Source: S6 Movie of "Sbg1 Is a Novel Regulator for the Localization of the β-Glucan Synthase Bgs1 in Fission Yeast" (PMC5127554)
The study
The authors ask what Sbg1, a small and little-studied protein encoded by an essential gene, does in cytokinesis and cell-wall formation in Schizosaccharomyces pombe, and how it relates to Bgs1, the glucan synthase that makes the linear β-1,3-glucan of the primary septum.

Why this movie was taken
It compares cells with Sbg1 (WT, top row) and cells lacking the gene (sbg1Δ, bottom row). Because the gene is essential, spores were dissected from tetrads, germinated on YE5S plates and filmed by spinning-disk confocal microscopy 24 h after dissection. Columns, left to right, judging by the colours: GFP-Bgs1 (grey), Rlc1-tdTomato (grey), merge (Bgs1 green, Rlc1 red), transmitted light. Rlc1 is the myosin regulatory light chain, a marker of the contractile ring. One frame every 10 min for about 10 h; clock in h:min. No scale bar; whether the two rows share the same display contrast is not stated.

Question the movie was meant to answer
Where is Bgs1 over time, relative to the cell outline and to Rlc1, in cells with and without Sbg1?

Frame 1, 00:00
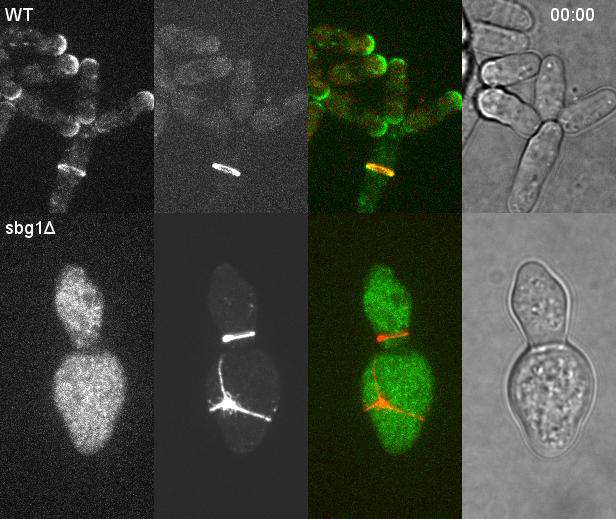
Fission yeast grow as rods by building new wall at their tips, then divide by closing an actomyosin ring while a septum forms behind it. Bgs1 is a multi-pass membrane enzyme that reaches the surface on secretory vesicles and spins linear β-1,3-glucan outward from the plasma membrane, so it can build wall only where it is inserted. In other work, Bgs1 activity also helps to anchor the ring and keep it intact (PMC4489101). The experiment asks whether Bgs1 still reaches those sites without Sbg1.

In wild type, Bgs1 caps the growing tips, and in one dividing cell it forms a band across the middle that coincides with the Rlc1 ring, so synthase and ring are together at the division plane.

The sbg1Δ cell has lost its rod shape: two swollen compartments meet at a narrow neck. A pale line crosses the neck just below an Rlc1 bar, probably an earlier cross-wall, complete or partial, so these may be two attached sisters. Bgs1 fills both compartments, with no tip cap, bright rim or band at the bar. It is probably held on internal membranes, though cleaved GFP or autofluorescence of a sick cell could add to the haze. Myosin still assembles, but in the larger compartment it forms a star-shaped clump with long cables; one frame cannot say whether this is a ring being built or one that has collapsed.

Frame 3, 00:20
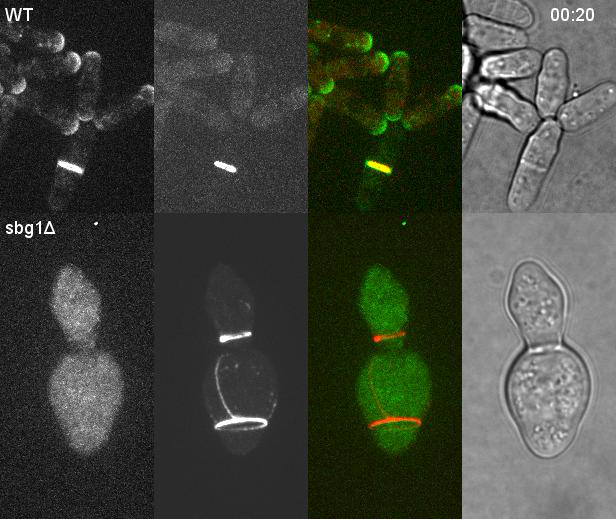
In wild type, the dividing cell begins to close a ring that already carried Bgs1. The Rlc1 ring narrows by nearly a fifth, while Bgs1 at the division plane becomes much brighter and now extends slightly beyond the ring on both sides. A pale line across the cell shows the septum forming. More Bgs1 has probably been delivered behind the ring, where it lays down primary septum as the membrane moves inward.

In sbg1Δ, the star-shaped clump spreads into a nearly closed ring by 00:10 and a smoother one by 00:20, with one cable still running toward the neck. Myosin can therefore still be gathered into a ring without Sbg1, though untidily; the star may have been an assembly intermediate or an older ring re-spreading. No clear Bgs1 band joins it, nor the Rlc1 ring at the neck, which keeps its width after 00:10. Bgs1's diffuse signal fades, possibly from bleaching, without moving to the surface. One ring has only just formed and the age of the other is unknown, so the missing Bgs1 cannot yet be called a failure.

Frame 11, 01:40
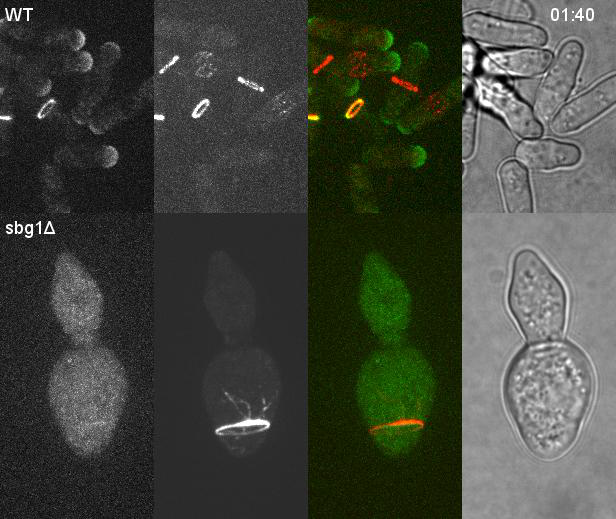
Wild-type cells show the full division cycle. The ring shrinks to a point by 00:50 and is gone at 01:00, while Bgs1 spans the finished septum. The daughters separate by 01:10; Bgs1 then leaves the new ends and, in one daughter, caps the opposite, probably old, end, where growth likely resumes. In neighbours, Rlc1 nodes condense into rings within about 10 minutes, and Bgs1 joins about 10 minutes after that. So its absence from the newly formed sbg1Δ ring at 00:20 was not, by itself, abnormal.

The sbg1Δ delay now is. Its large ring keeps its width for 80 minutes, whereas the wild-type ring went from full width to closed within an hour. At most a faint Bgs1 line marks it from about 01:10 (possibly Rlc1 bleed-through). Without septum growth, it probably lacks support for inward closure. The long cable shortens into branches at the ring. The neck ring narrows only slightly before it collapses to one side at 01:10 and is gone by 01:30, perhaps from poor anchorage, though off-centre closure is possible. The upper tip, unchanged at 00:40, lengthens from about 01:20, around when its compartment loses that ring. It does so without a Bgs1 cap, so other synthases may be adding wall.

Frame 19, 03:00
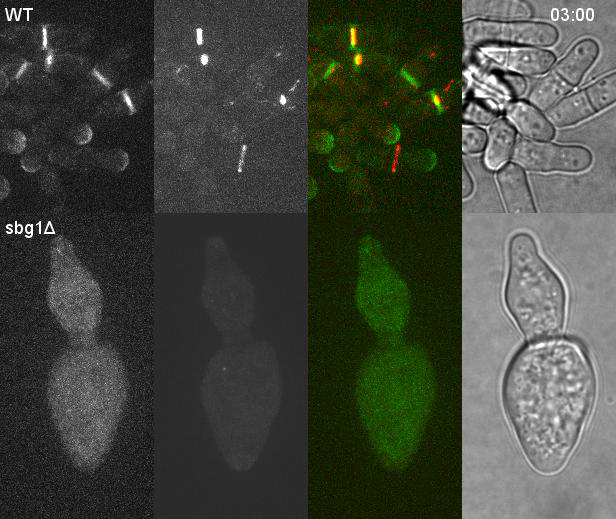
The sbg1Δ ring fails by collapsing instead of closing. It stays wide until 02:10, but from about 02:00 Rlc1 gathers at one edge; by 02:20 it is a clump on that side of the cell with short cables, by 02:30 a dot, and it is gone from that site by 03:00. No septum or furrow appears in its plane, so the compartment stays undivided. Myosin can evidently still contract, but the ring was probably poorly anchored to membrane and wall and slid or tore free, like the neck ring. The lower end, static while the ring was present, begins to extend once it is gone, as if growth resumes when cytokinesis ends. Small puncta in the Bgs1 channel cluster near that end at 02:20–02:40, possibly trapped vesicles or autofluorescent granules; otherwise Bgs1 stays diffuse, with no septum band. The upper tip also lengthens.

In wild type, one ring already carrying Bgs1 at 01:40 closes by 02:10. Another, bare at 01:40, gains Bgs1 within 10 minutes, starts to narrow by about 02:20 and is gone by 03:00, leaving Bgs1 across its septum; a younger ring is nearly closed. As one long cell builds its ring, its tip cap fades, so Bgs1 shifts from growth to division. Wild-type rings thus take some 40–80 minutes to close, while the mutant ring stayed wide for about 110.

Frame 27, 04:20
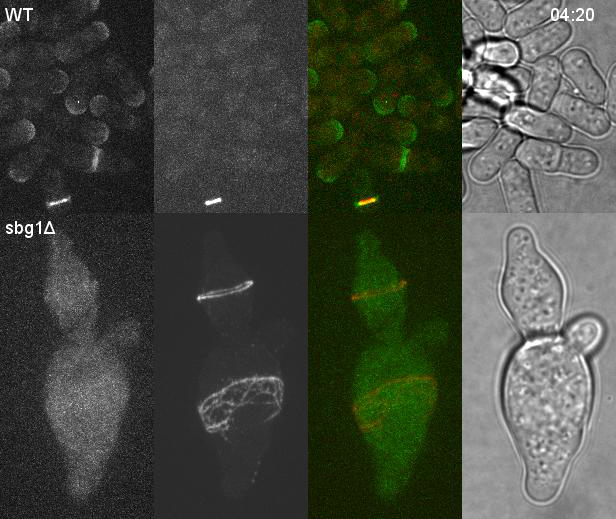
The sbg1Δ cell begins another round of ring assembly although the last one produced no septum, so its cycle has probably not stopped, though a repeated attempt within one long cytokinesis is possible. It has no rings until 03:40, and meanwhile its lower end extends fast into a narrow tip, with only scattered Bgs1-channel puncta there and no cap. A rounded bulge, clear by 03:20, emerges beside the neck, probably where turgor pushes out weak wall, though a misplaced growth site is possible. Faint Rlc1 specks at 03:50 become networks in both compartments by 04:10, as extension slows. The upper one is a nearly tidy ring by 04:20; the wider one is still a meshed band, with more surface to gather. This synchrony may reflect sister timing, or shared cytoplasm if the line across the neck is an incomplete wall. Bgs1 stays otherwise diffuse, also in the bulge, but these rings are still too young for its absence to be telling.

Wild type sets the expected sequence: a ring bare at 03:00 gains Bgs1 by 03:20, narrows and is gone by 04:10, leaving Bgs1 across the septum. Another follows from nodes at 03:30, already carrying Bgs1 at 03:50. Elsewhere, daughters separate and Bgs1 returns to tips.

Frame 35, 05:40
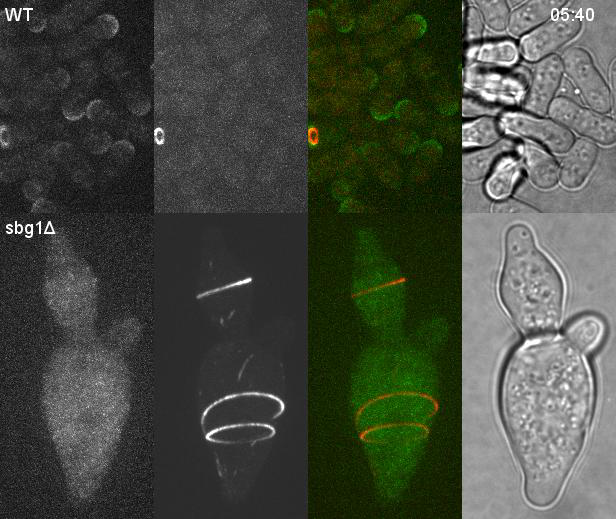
In sbg1Δ, myosin sorts itself into clean rings, but these do not close. The meshed band in the wide compartment resolves into several hoops by 04:30, and these reduce to two by 05:30: a closed ring and an arc still open on one side. Cross-linking and myosin pulling probably bundle the network locally, but over so broad a surface it coalesces at more than one place. The ring in the upper compartment tightens into a single bundle within 30 minutes, then keeps nearly its full width to 05:40, while its Rlc1 shifts until one edge is about twice as bright as the other. Short Rlc1 rods also appear away from the rings, perhaps on stray actin cables. The lower end, which lengthened while no ring was present, has almost stopped.

These rings are now old enough for the missing Bgs1 to count: it remains diffuse, with no convincing ring, rim or septum. In wild type, a Bgs1-bearing ring closes to a dot by 04:50 and the daughters separate soon after 05:00. Another, faint at 04:50, gains Bgs1 and has narrowed by about a third by 05:40. This second failure to close supports the idea that ring assembly works without Sbg1, whereas Bgs1 delivery or retention and closure do not.

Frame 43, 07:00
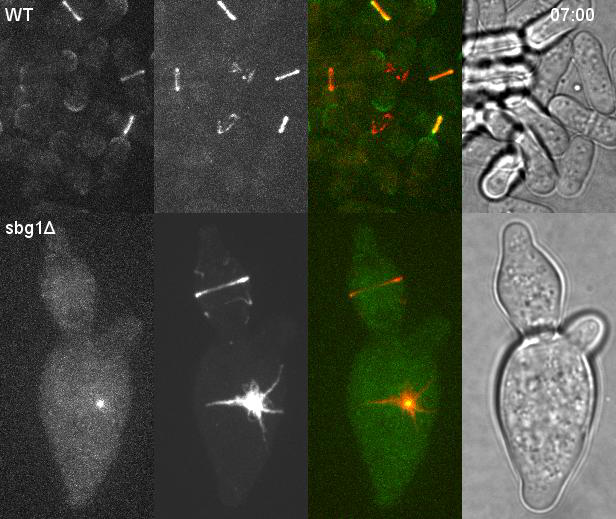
In sbg1Δ, both structures in the wide compartment fail by collapsing sideways. At 05:50 the open arc thickens on one side, and by 06:00 it is a clump while the ring below is still whole; by 06:10 arc and ring are two linked clumps, which fuse by 06:20 into a star whose arms mostly shorten by 06:50. Myosin is probably reeling in actin cables that have slipped off a poorly anchored cortex, and no septum forms. Unlike the earlier clump, this one persists. Because a star can come from collapse, the one at 00:00 may have been a failed ring re-spreading. The upper ring stays at full width, now about 160 minutes after forming.

Bgs1-channel signal appears wherever Rlc1 is densest: a faint line on the lower ring at 05:50–06:00, spots at the clumps, and a weak spot at the bright edge of the upper ring. Because it follows Rlc1 so closely, bleed-through is likely, although trapped vesicles are possible. Elsewhere Bgs1 stays diffuse.

In wild type, the partly closed ring becomes a dot by 06:10 and disappears by 06:30. Nodes seen at 06:10 form a ring by 06:20, clearly carrying Bgs1 by 06:40.

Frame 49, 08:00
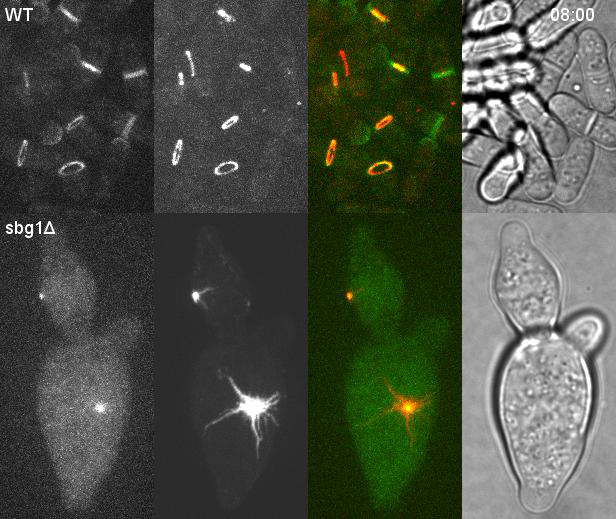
The last sbg1Δ ring now fails the way the others did, by sliding to one side. It keeps nearly its full width until about 07:40, over three hours after forming, but its Rlc1 moves within the ring: densest at one edge until 07:10, it evens out at 07:20 and builds up at the opposite edge from 07:30. By 08:00 only a cortical clump with short cables remains, with no furrow or septum. Myosin probably drew the bundle toward that edge until the other side let go; since the denser edge had switched, Rlc1 density alone did not mark where the ring would end up. A Bgs1-channel spot emerges faintly at 07:50 and is clear at 08:00, just as Rlc1 concentrates there, which favours bleed-through, although co-clustered Bgs1 is not excluded. In the wide compartment the star persists while its arms change length and direction, so it is probably still capturing actin cables; elsewhere Bgs1 stays diffuse.

In wild type, nodes at 07:00 form a ring by 07:20, gain Bgs1 by 07:30 and have narrowed by about a third at 08:00. Two older rings close and disappear, leaving Bgs1 across their septa.

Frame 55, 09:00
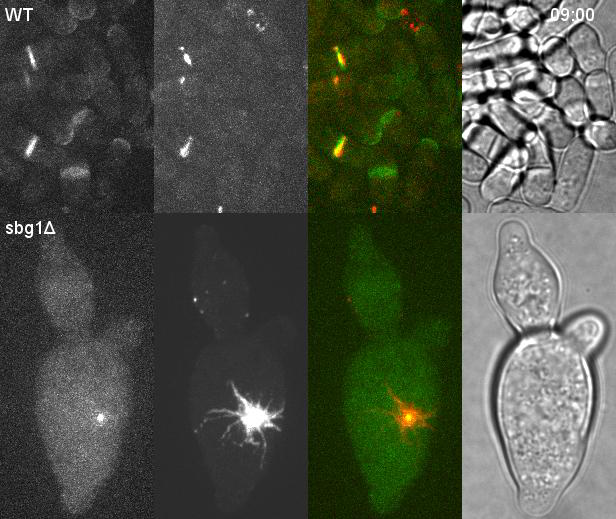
In sbg1Δ, the upper compartment dismantles its failed ring without having divided. Its Rlc1 clump loses its cables by 08:20 and shrinks to a small spot by 08:30, leaving only scattered specks. The Bgs1-channel spot fades with it, again favouring bleed-through, though a shared cluster dispersing would look similar. The wide compartment keeps its star, with arms that lengthen, bend and retract, so the two myosin structures no longer share a fate. The star probably persists because it holds more cross-linked actin and keeps capturing cables. Diffuse Bgs1 still forms no cap or band, and the outline hardly changes, suggesting that growth has nearly stalled.

In wild type, two rings open at 08:00 become dots by 08:30–08:40 and vanish by 08:50, each leaving Bgs1 across the septum. A ring nearly bare of Bgs1 at 08:00 gains it by about 08:30 and narrows by 09:00. Older septa split, and the new daughter ends round up as turgor pushes them outward, with Bgs1 leaving the division site.

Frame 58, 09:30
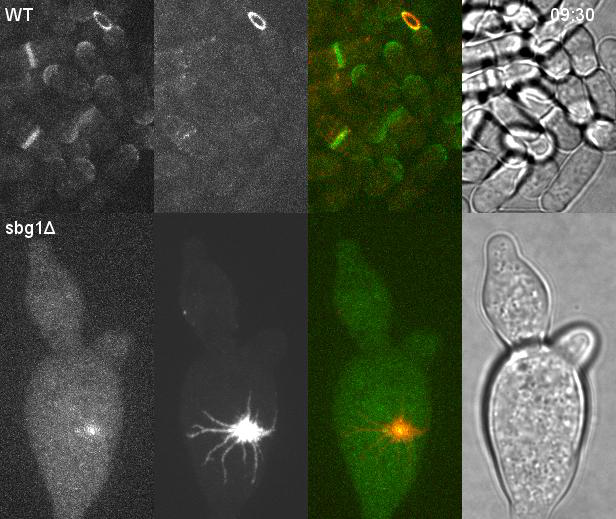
In sbg1Δ, the myosin star is remodelled rather than dismantled. Its irregular arms become longer, more evenly spread cables by 09:20, and these persist to 09:30. Actin probably now extends the cables about as fast as myosin reels them in, so the star neither collapses nor re-forms a ring; arms spreading along the cortex would look similar. The Bgs1-channel spot loosens from a compact dot into a fainter patch with short rays along the Rlc1 arms. This again fits bleed-through, although Bgs1 vesicles on the cables are not excluded. The remaining Rlc1 specks in the upper compartment almost vanish, and diffuse Bgs1 still forms no cap or band.

In wild type, nodes condense into a ring by 09:10, which gains faint Bgs1 by 09:20 and clear Bgs1 by 09:30. Two narrowing rings disperse by 09:20–09:30, leaving Bgs1 across their septa. An older septum splits by 09:10 as its Bgs1 band breaks into curved edges, and Bgs1 caps become clearer at several cell ends.

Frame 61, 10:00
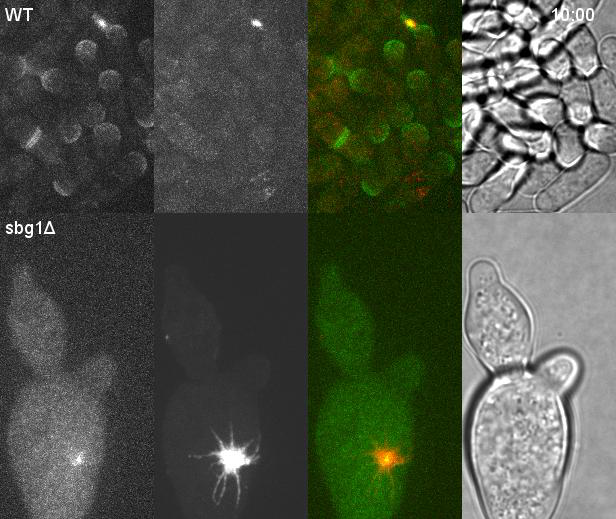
In sbg1Δ, the myosin star keeps turning over its cables without becoming a ring. The long sideways arms shorten by 09:40, arms toward the neck lengthen by 09:50, and most are shorter by 10:00. Actin growth and myosin reeling therefore probably alternate, rather than holding the steady balance I suggested at 09:30. The Bgs1-channel spot stays at the star's core, still best explained by bleed-through, and diffuse Bgs1 forms no cap or septum band.

In wild type, the ring that gained clear Bgs1 at 09:30 narrows steadily to nearly a point by 10:00, with Bgs1 trailing outward from it as membrane and septum advance together. Older septa split at 09:40 and 10:00, Bgs1 caps cell ends, and Rlc1 nodes appear in another long cell.

Over ten hours, this one mutant cell, or attached pair if the neck is walled off, built several rings but closed none into a septum. Sbg1 thus appears necessary for placing or keeping Bgs1 at the surface, in line with other work in which Bgs1 was never found at the division site of sbg1Δ cells in late mitosis although its protein level was normal (PMC5066963). Ring failure is probably at least partly a consequence, though a direct role in ring stability remains possible.

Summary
Wild-type fission yeast move Bgs1 between two building sites, the growing tips and the division plane. Rlc1 nodes condense into a ring within about 10 minutes. Bgs1 usually joins 10–20 minutes later, and the ring narrows as membrane and septum advance, closing about 40–90 minutes after it formed. One ring, bare of Bgs1 at 03:00, carried it by 03:20 and was gone by 04:10, leaving Bgs1 across the septum. Daughters then separated and Bgs1 returned to cell ends.

The sbg1Δ cell, or attached pair, already had a line across its neck, probably an older cross-wall, but none of the rings followed here built a visible septum. Its neck ring collapsed at 01:10, and its first large ring failed by 02:20 after staying wide. New networks from 03:50 became rings: two in the wide compartment that collapsed into a star at 05:50–06:20, and one in the upper compartment that slid sideways by 08:00. The star was still turning over its cables at 10:00. Bgs1 stayed mostly diffuse, while the ends lengthened, mainly when their compartment held no ring, and a bulge was clear beside the neck by 03:20.

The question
The movie answers the localization question clearly for wild type and, for sbg1Δ, in one cell or pair. With Sbg1, Bgs1 caps tips, joins Rlc1 rings after they form and stays on the septum after Rlc1 leaves (00:00, 03:00, 09:00, 10:00). Without Sbg1, Bgs1 fills the cell interior, with some puncta near the extending lower end, but no tip cap, bright rim or convincing ring band, even beside mature rings at 05:40. The signal at the densest myosin (06:00, 08:00, 10:00) is probably bleed-through. Other work agrees: Bgs1 was mislocalized, never at the division site, in late-mitotic sbg1Δ spores, at normal protein level (PMC5066963). The reason is only partly answered: failed delivery, failed retention and cleaved GFP look alike here, weak surface Bgs1 could be hidden, and a 24-hour deletion may have secondary defects.

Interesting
First, mutant rings hold their width, one for over three hours, then collapse sideways, suggesting weak anchorage. Companion movies of two other sbg1Δ cells also show rings staying wide for hours. I am fairly confident of the behaviour, less of the cause. Comparing acute depletion of Sbg1 with that of Bgs1, with membrane and ring-anchor markers, would separate a direct role in anchorage from the effect of losing septum growth.

Second, rings reappeared in both compartments at about 03:50 after earlier ones failed. I took this as a probable continuing cell cycle, but without nuclei visible it could be one prolonged cytokinesis attempt. Nuclear, spindle-pole and septation-signalling markers would decide; photoactivating a cytoplasmic protein would test whether the line across the neck seals the compartments.

Third, the upper tip lengthened from about when the neck ring was lost, and the lower end extended only after the first large ring was gone, slowing again as new rings formed. Growth and division may thus still alternate without visible Bgs1 caps. Other synthases probably add wall, although turgor may stretch weak wall, especially at the bulge. Tagging Bgs4 and Ags1, pulse-labelling the wall and varying osmotic pressure would distinguish synthesis from stretching.

